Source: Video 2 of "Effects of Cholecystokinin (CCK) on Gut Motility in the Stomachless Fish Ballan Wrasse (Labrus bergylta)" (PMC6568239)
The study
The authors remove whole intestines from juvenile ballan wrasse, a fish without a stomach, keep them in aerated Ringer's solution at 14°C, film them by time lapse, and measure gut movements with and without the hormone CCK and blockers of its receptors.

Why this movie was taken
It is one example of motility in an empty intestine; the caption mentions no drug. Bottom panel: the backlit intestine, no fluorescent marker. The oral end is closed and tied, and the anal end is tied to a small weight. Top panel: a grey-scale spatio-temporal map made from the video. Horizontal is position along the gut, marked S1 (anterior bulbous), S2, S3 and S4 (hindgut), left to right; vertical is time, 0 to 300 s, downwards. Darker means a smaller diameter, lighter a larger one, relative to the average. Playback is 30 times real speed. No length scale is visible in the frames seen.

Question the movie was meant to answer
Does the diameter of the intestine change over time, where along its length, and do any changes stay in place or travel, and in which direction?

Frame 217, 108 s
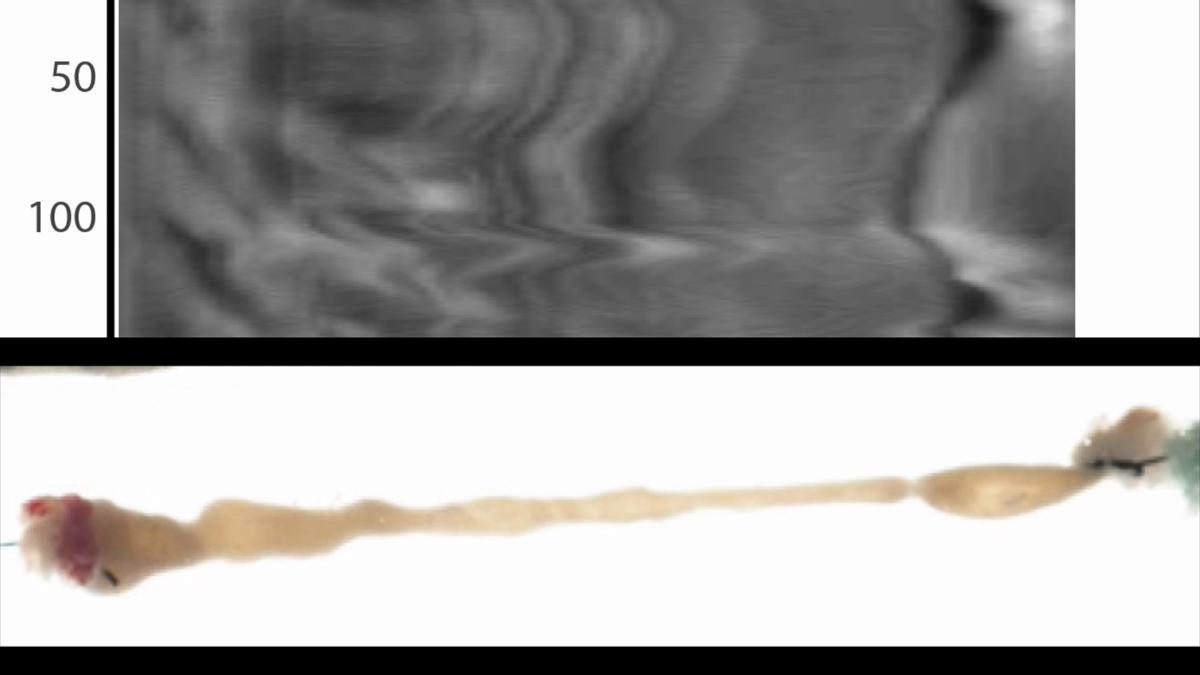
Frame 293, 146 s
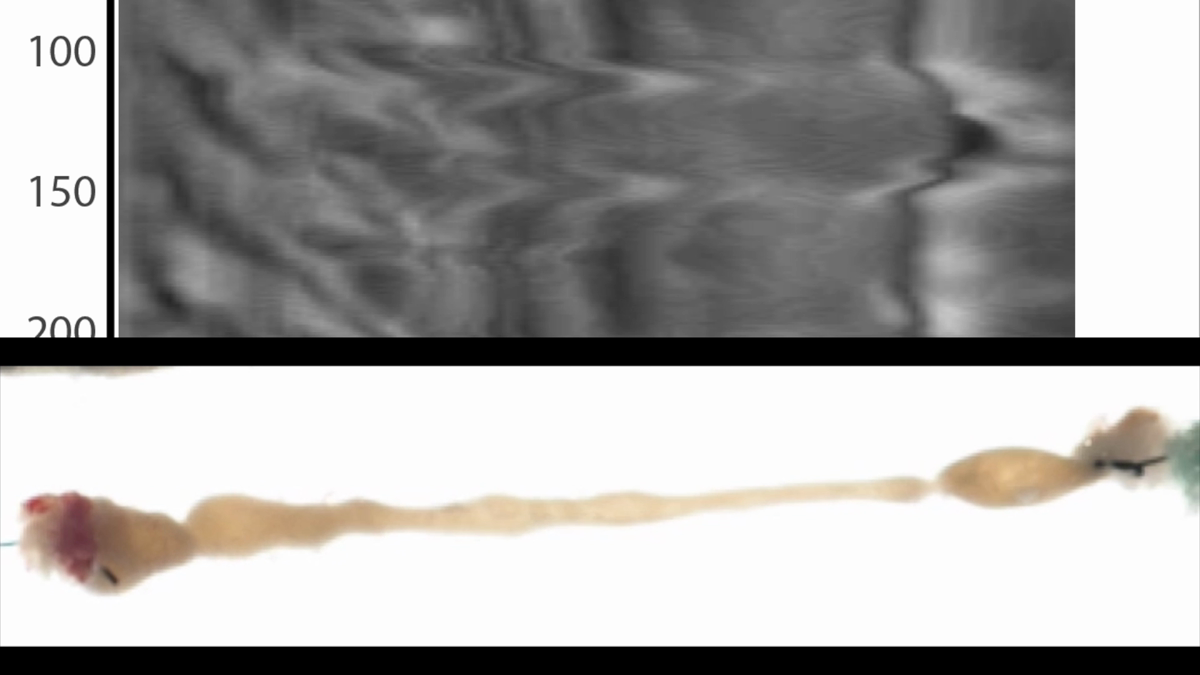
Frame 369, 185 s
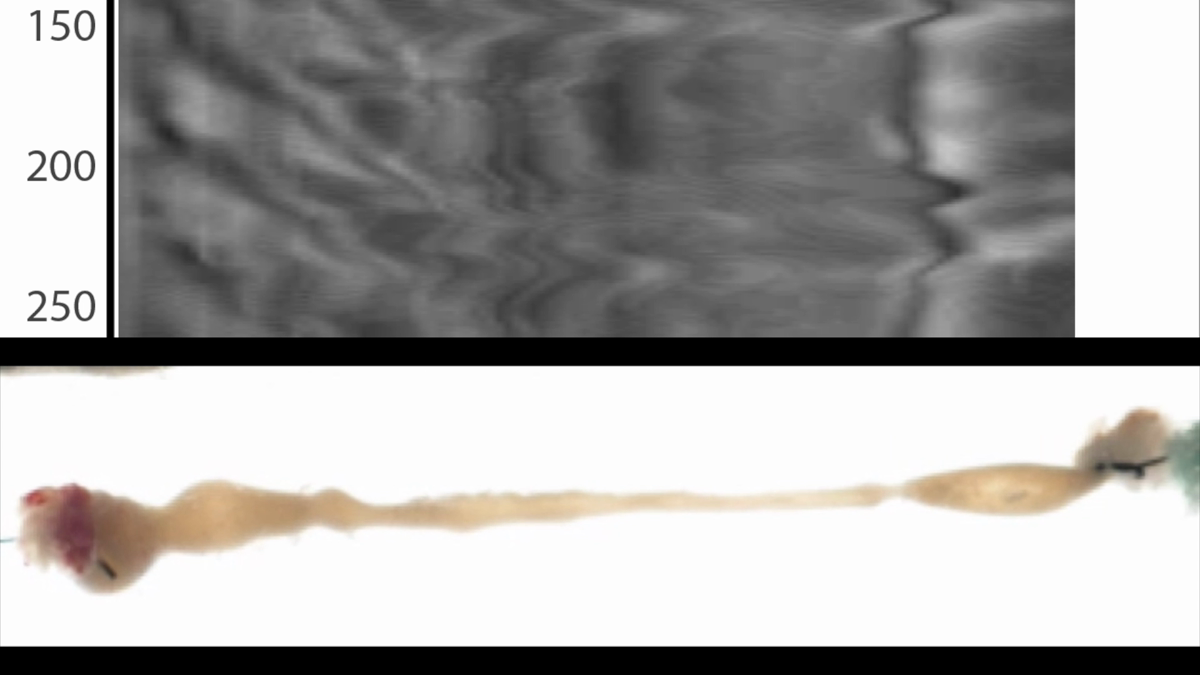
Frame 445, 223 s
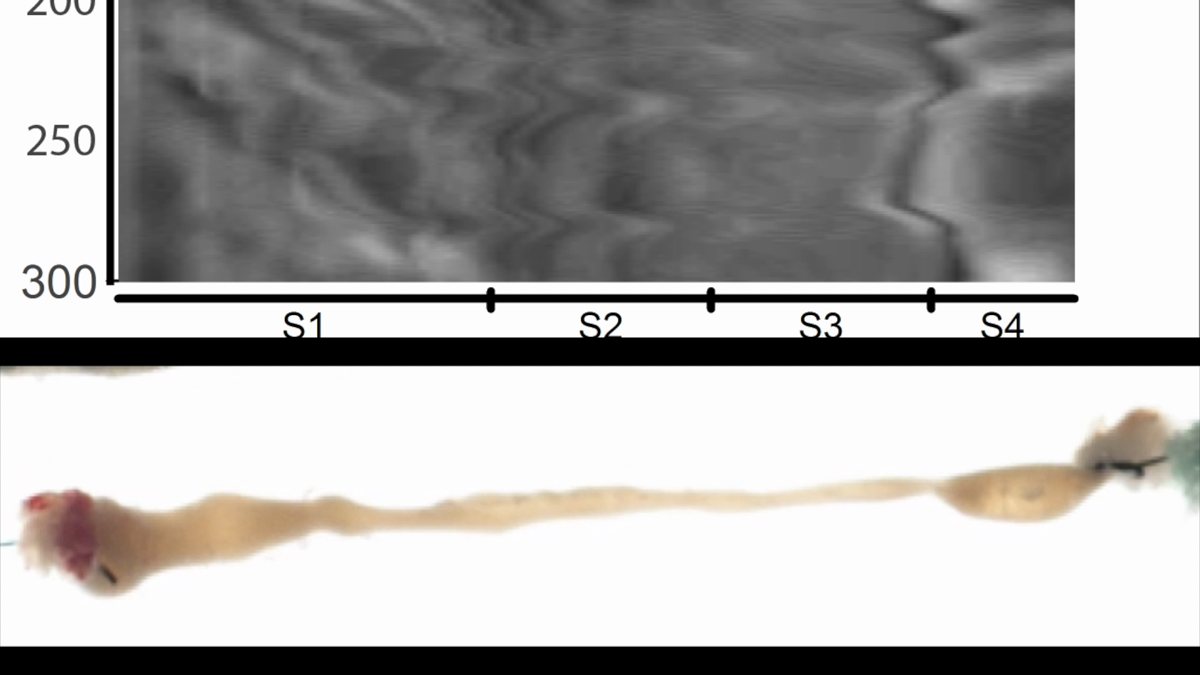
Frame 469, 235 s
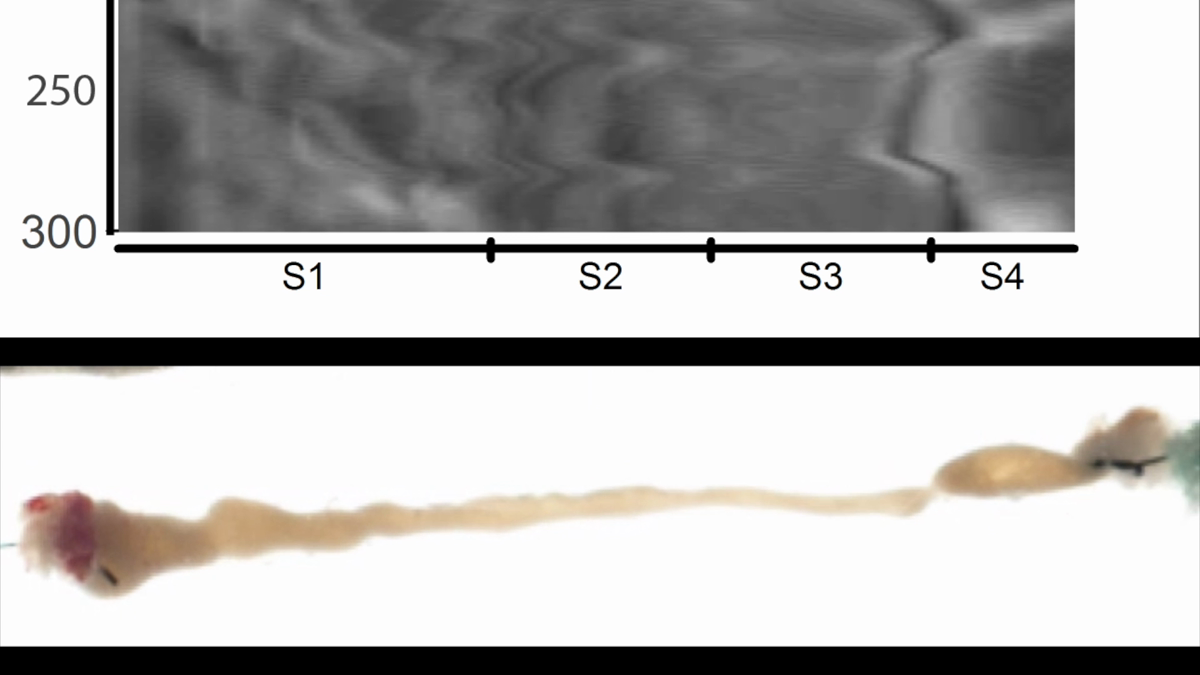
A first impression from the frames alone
The hindgut may answer some cycles and skip others, as a refractory follower would. Seen: hindgut shortening starts soon after the bulges near 103 s (about 2 s later), 192 s (about 9 s later) and 270 s (about 1 s later), but not after those near 149 and 235 s, which fall while the hindgut is still releasing or has just released. Inference: if posterior events recur about every 40 s and the hindgut cannot fire again while recovering, its 70-100 s spacing would be a skipped-beat response and would need no separate clock. Against it: the second burst at 216-223 s had no obvious bulge before it, and the first cycle, at about 9-105 s, skips without visible bulges.

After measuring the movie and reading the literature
Wrasse hindgut shortens on every second gut beat
In one isolated wrasse intestine filmed for five minutes, the end of the midgut swelled seven times, about every 43 seconds, and the hindgut next to it made a large shortening near four of the seven swellings, the first, third, fifth and seventh; the cause is untested and the one other film that could show it did not.

The hindgut of this isolated wrasse intestine is a brown sac between a narrow midgut and a tied anal end. The first reader proposed that it answers some midgut beats and skips others, as a refractory follower would. The decisive tests, a longer record and stretch at set delays, cannot be run here, and an absolute refractory period is contradicted by the film.

The skipping is visible. I outlined the gut in every frame and followed the junction, the swelling just oral to it, and points along the wall. The swelling appears seven times, every 41-50 s; the two early ones are weak and vanish at the strictest threshold but can be seen. The bulb has a similar rhythm, about 40 s. Large hindgut shortenings start at 13, 104, 199 and 271 s, near swellings 1, 3, 5 and 7: four of seven. After swellings 2, 4 and 6 the junction moved 0, 13 and 9 px, against 40-64 px. The chance of this order is 1 in 35, judged after the fact; without the two weak swellings the alternation has no real support.

The swelling goes with shortening of the end of the midgut, while both ties stay nearly still. Midgut and hindgut therefore pull on each other at fixed length (r = -0.92). At all three skipped beats the hindgut starts to let go 1-2 s before the midgut shortens, and two of four shortenings begin before the swelling peaks. Some apparent cause and response is thus two ends of one rope. Mechanics alone do not explain everything: at 152 and 239 s the hindgut was long and the swelling large, as at 104 s, yet little followed.

After its peak at 208 s the hindgut partly released and shortened again from 216 s without a clear swelling. A relative recovery remains possible: hindgut length as the swelling rose predicted the response (Spearman 0.93, n = 7), but a separate hindgut rhythm of 70-95 s predicts that too. Phase locking is marginal for four onsets (p = 0.03-0.05) and absent for six (p = 0.22).

Video 5, the one other testable film, does not repeat the pattern; Videos 3 and 4 cannot test it. In Figure 8B,C the border zigzags irregularly. The claim covers one gut.

The paper draws this junction as a 'hindgut sphincter' line in Figure 3H, but passages read do not discuss its timing. Chick hindgut and cloaca show the nearest coupling, also imperfect. What is left as new is the alternate order, seen; its cause is untested.

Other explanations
1. The hindgut has its own slower rhythm of about 70-95 s, loosely coupled or by chance near twice 43 s; about 0.3. For: junction autocorrelation peak at 86 s for t>=95 s; the 216 s restart; locking not significant with all six onsets (p = 0.22). Against: the four large onsets lie within 0.16 cycle of bulge peaks (p 0.03-0.05).
2. Mechanical tug-of-war alone; about 0.25. With both ends nearly fixed, one part must lengthen as the other shortens. For: r = -0.92; at 3 of 3 skipped bulges distal S3 shortening starts 1-2 s after hindgut release (40/42, 132/133, 229/231 s), so these bulges may partly be S3 taking up slack. At a sampling of 1 s this order is barely resolved. Against as the whole story: hindgut width rose from about 50 to 79 px in the first event, and similar S3 bulges gave unequal recoil. It probably contributes under every reading.
3. Segmentation, splice or drift artefact; below 0.05. Junction traces agree at r >= 0.998 over three thresholds; bulges seen by eye.

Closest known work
Nearest: PMC8874353 (opened, passages): embryonic chick; hindgut waves are 'frequently accompanied' by strong cloacal contractions that pull the hindgut, and cutting the link stops them. Same: a terminal chamber tied to an upstream rhythm, not on every wave, pulling its neighbour. Different: bird embryo; no alternate-beat order in the passages read.
PMC10245550 (opened, passages): optogenetic hindgut waves evoke cloacal contraction in 77.8% median, 51.5-51.6% average. Same: imperfect following. Different: refractoriness is discussed for the hindgut, not the cloaca; cause was tested there, not here.
PMC7877642 (opened, passages): same species and method, effects of a bolus; no hindgut skipping in the passages found.
PMC6568239 (source, opened): plots the junction trace, does not analyse its timing.
Left as new: only the alternate order (4 of 7 beats) in one fish gut.

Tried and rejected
Raw hindgut outline area as a volume measure: fell in shortenings, but depends on tilt and the junction cut. Centreline slack (arc minus chord): median 1.7 px, up to 6 px, too small and noisy to separate passive push from active pull. Cross-correlation of bulge with junction velocity: strongest value -0.45 at -6 s (the bulge grows as or after the hindgut lengthens), only +0.29 at +9 to +12 s; this is against simple one-to-one driving. Phase test with other onset sets: six onsets R 0.31 (p = 0.22), eight onsets R 0.48 (p = 0.02, includes small rebounds), so locking depends on which onsets are counted. Video 5 junction by steepest slope was unstable; width and intensity shift used instead. Script failures were array-length errors and were rerun.

